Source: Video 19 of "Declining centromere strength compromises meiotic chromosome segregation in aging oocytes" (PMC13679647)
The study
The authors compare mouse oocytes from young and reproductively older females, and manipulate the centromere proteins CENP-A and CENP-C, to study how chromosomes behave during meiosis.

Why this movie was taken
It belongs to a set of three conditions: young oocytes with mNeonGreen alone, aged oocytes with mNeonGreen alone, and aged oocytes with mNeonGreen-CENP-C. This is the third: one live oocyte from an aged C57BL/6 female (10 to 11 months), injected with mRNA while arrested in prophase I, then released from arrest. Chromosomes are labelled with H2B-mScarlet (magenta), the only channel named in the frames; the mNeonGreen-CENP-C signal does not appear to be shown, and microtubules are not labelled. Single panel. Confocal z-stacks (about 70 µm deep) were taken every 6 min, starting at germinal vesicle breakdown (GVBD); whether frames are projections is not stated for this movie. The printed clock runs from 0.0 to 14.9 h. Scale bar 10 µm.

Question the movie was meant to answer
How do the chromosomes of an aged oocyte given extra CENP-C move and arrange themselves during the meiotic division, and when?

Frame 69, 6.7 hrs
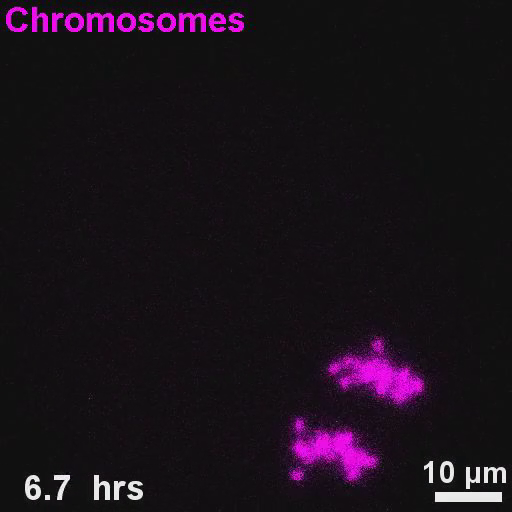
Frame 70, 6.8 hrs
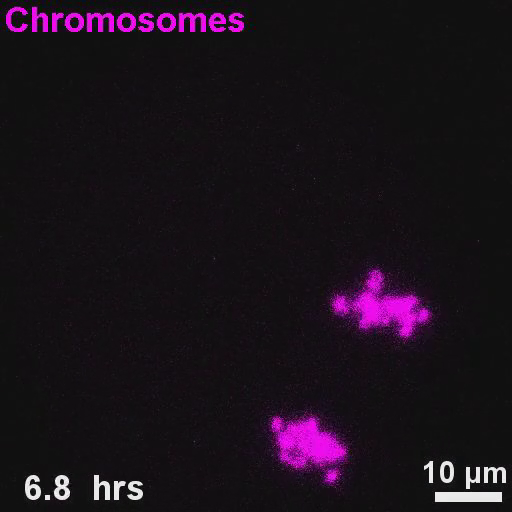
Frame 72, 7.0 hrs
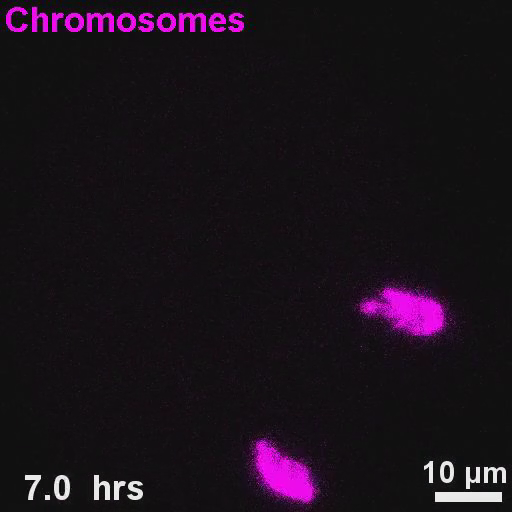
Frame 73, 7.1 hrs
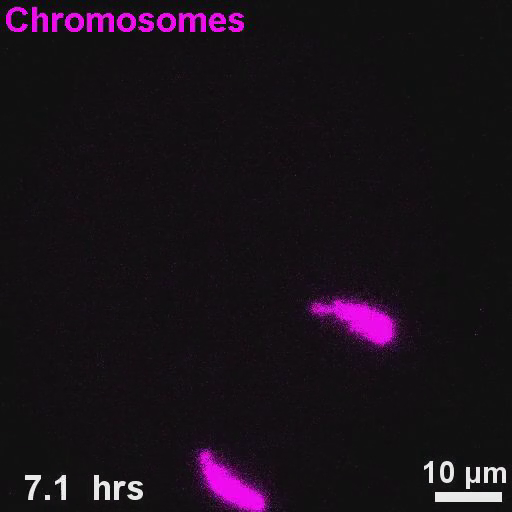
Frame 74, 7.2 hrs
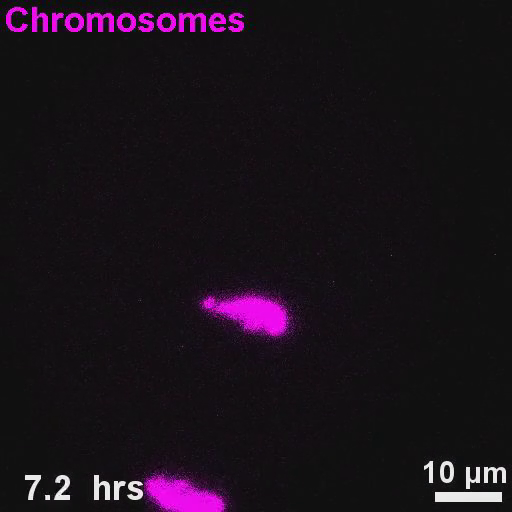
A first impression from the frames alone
Anaphase I starts with both homolog sets beneath the cortex; one is then drawn about 30 µm back into the oocyte. Seen: at 6.7-7.0 h the sets separate along the surface, both close to the edge. From 7.1 to 7.5 h one crosses the cytoplasm while its partner stays at the rim, and the sets remain about 30 µm apart, so this is not further segregation. Known: in fertilised mouse eggs at anaphase II, furrow contraction and cortical attraction can pivot a parallel spindle [PMC8448345]; whether meiosis I spindles start parallel is disputed [PMC6168559]. Inference: which set was discarded may have been settled only after anaphase. This could be specific to this oocyte, or related to age or CENP-C.

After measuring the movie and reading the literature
Egg division starts parallel, then pivots inward
In one of six mouse eggs examined, from an ageing female, the two separating chromosome groups first both lay near the cell edge in the flattened image and then swung round within about half an hour so that one lay deeper and the other went to the edge; side-on first divisions were already known, and the cause was not tested here.

Two tests this claim needs could not be run: the frames are flattened stacks, so true depth is unknown, and no membrane or tubulin label separates a turning spindle from a rolling oocyte. A texture test for roll failed. The full sequence is seen in 1 of 6 oocytes.

A mouse oocyte usually sends its first meiotic spindle to the surface pole-first, so one homolog set faces the cortex and the other the cytoplasm. In this aged oocyte given CENP-C, the line joining the sets instead runs within 12 degrees of the local surface tangent from 6.7 to 7.0 h. The centroids start 14-15 um from the fitted edge and are both about 6 um from it by 7.0 h, about 31 um apart.

From 7.1 to 7.7 h the pair turns about 78 degrees in the image while staying about 30 um apart, so segregation is essentially over. One set travels about 38 um across the image, but its depth changes by only 17 um at peak and 13 um after settling. The first reader's '30 um back into the oocyte' is too large. Nor does the partner stay put: it shifts left, is clipped by the frame, and reappears near its old place. The outline rounds up meanwhile.

Roll about the viewing axis fits poorly, because one set's distance from the cell centre roughly halves. Roll out of the plane remains possible.

The five other movies give limited support. One young control starts at 17-29 degrees and swings to 79 degrees, but tilts back to 14-20 degrees with both sets at similar depth. Another control starts steeply and becomes parallel, the reverse. The remaining three, including the other aged oocyte and the other CENP-C oocyte, start steeply. One oocyte per condition cannot show an effect of age or CENP-C.

In the passages read, the source paper measures chromosome scatter, alignment and lagging, not spindle-cortex angle. Fig. 6 c, which shows this experiment, could not be opened; only its legend was read.

PMC6168559 already reports non-perpendicular first-division spindles in untreated oocytes, with asymmetric division when one pole anchors. PMC8448345 explains a similar turn in meiosis II by furrow ingression and cortical attraction; that cause is borrowed, not tested here.

What remains new is one more example with a measured 2D turn. The idea that the fate of each set was decided only after anaphase is untested. Measuring 3D axis-to-cortex angles in the authors' stacks would be the direct check.

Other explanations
1. Whole-oocyte roll, alone or mixed with a pivot: about 20% that it explains most of the motion. For: joint leftward shift in frames 72-74; V5's polar body appears displaced between frames 90 and 110. Against, for roll about the viewing axis: it would keep each set's distance from the oocyte centre, yet A's falls from about 27 to about 9-16 um and B returns near its starting bearing (worked from a check coordinates, B clipped). The outline's long axis turns the other way, weak evidence because the outline is then nearly round. Out-of-plane roll is not excluded. Texture correlation could not decide.
2. Projection artefact: one set only looked near the edge, or later lies near the front or back surface. About 8%, not excluded. Against: both sets approach the fitted edge in the same frames, and a deep object cannot project onto the limb.
3. Specific to age or CENP-C: under 5%, and not testable with one oocyte per condition. The other aged oocyte (V18) and the other CENP-C oocyte (V12) start steeply; a young control (V3) starts roughly side-on.

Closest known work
Nearest: PMC6168559 (opened). Untreated young mouse oocytes in meiosis I: most enter anaphase perpendicular, but non-perpendicular cortical spindles occur (n=11 and n=14 measured), and division becomes asymmetric if one pole anchors to the cortex (n=13, Fig. 8f, Movie 33). It also cites work proposing a parallel meiosis I spindle that rotates 90 deg after anaphase (its ref. 16, Elbaz 2010, not opened). Same: cell type, division, side-on start, asymmetric outcome. Differs: young B6CBAF1; 'non-perpendicular' means over 10 deg off; I read its text, not its movies. Left as new: only one further example, in an aged oocyte with extra CENP-C, with a measured 2D turn.
PMC8448345 (opened): anaphase II rotation by furrow ingression and cortical attraction; same geometry, meiosis II.
PMC3179692 (opened): rotation in meiosis II by cap protrusion and a one-sided furrow.
PMC6063951 (title and abstract only): bivalent orientation and meiotic drive before anaphase I.

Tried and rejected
- Automatic set finding was confounded by title text in V3 and V5 (other13 and other15); those rows are discarded and replaced by a check. V3/V5 separations in a check are two-cluster means over spindle-overlapped signal and run low; their angles are approximate.
- First V17/V18 pass took stray chromosomes for anaphase; anaphase frames were re-chosen by eye.
- V18 frame 76 ellipse failed (a 42 um); V17/V18 outlines run off-frame, so only approximate angles are used.
- Polar texture correlation as a test of oocyte roll: uninformative; peak lags were erratic in quiet frames too.
- Seven searches found no paper on meiosis I spindle angle at anaphase in aged oocytes; the search matches titles and abstracts only.

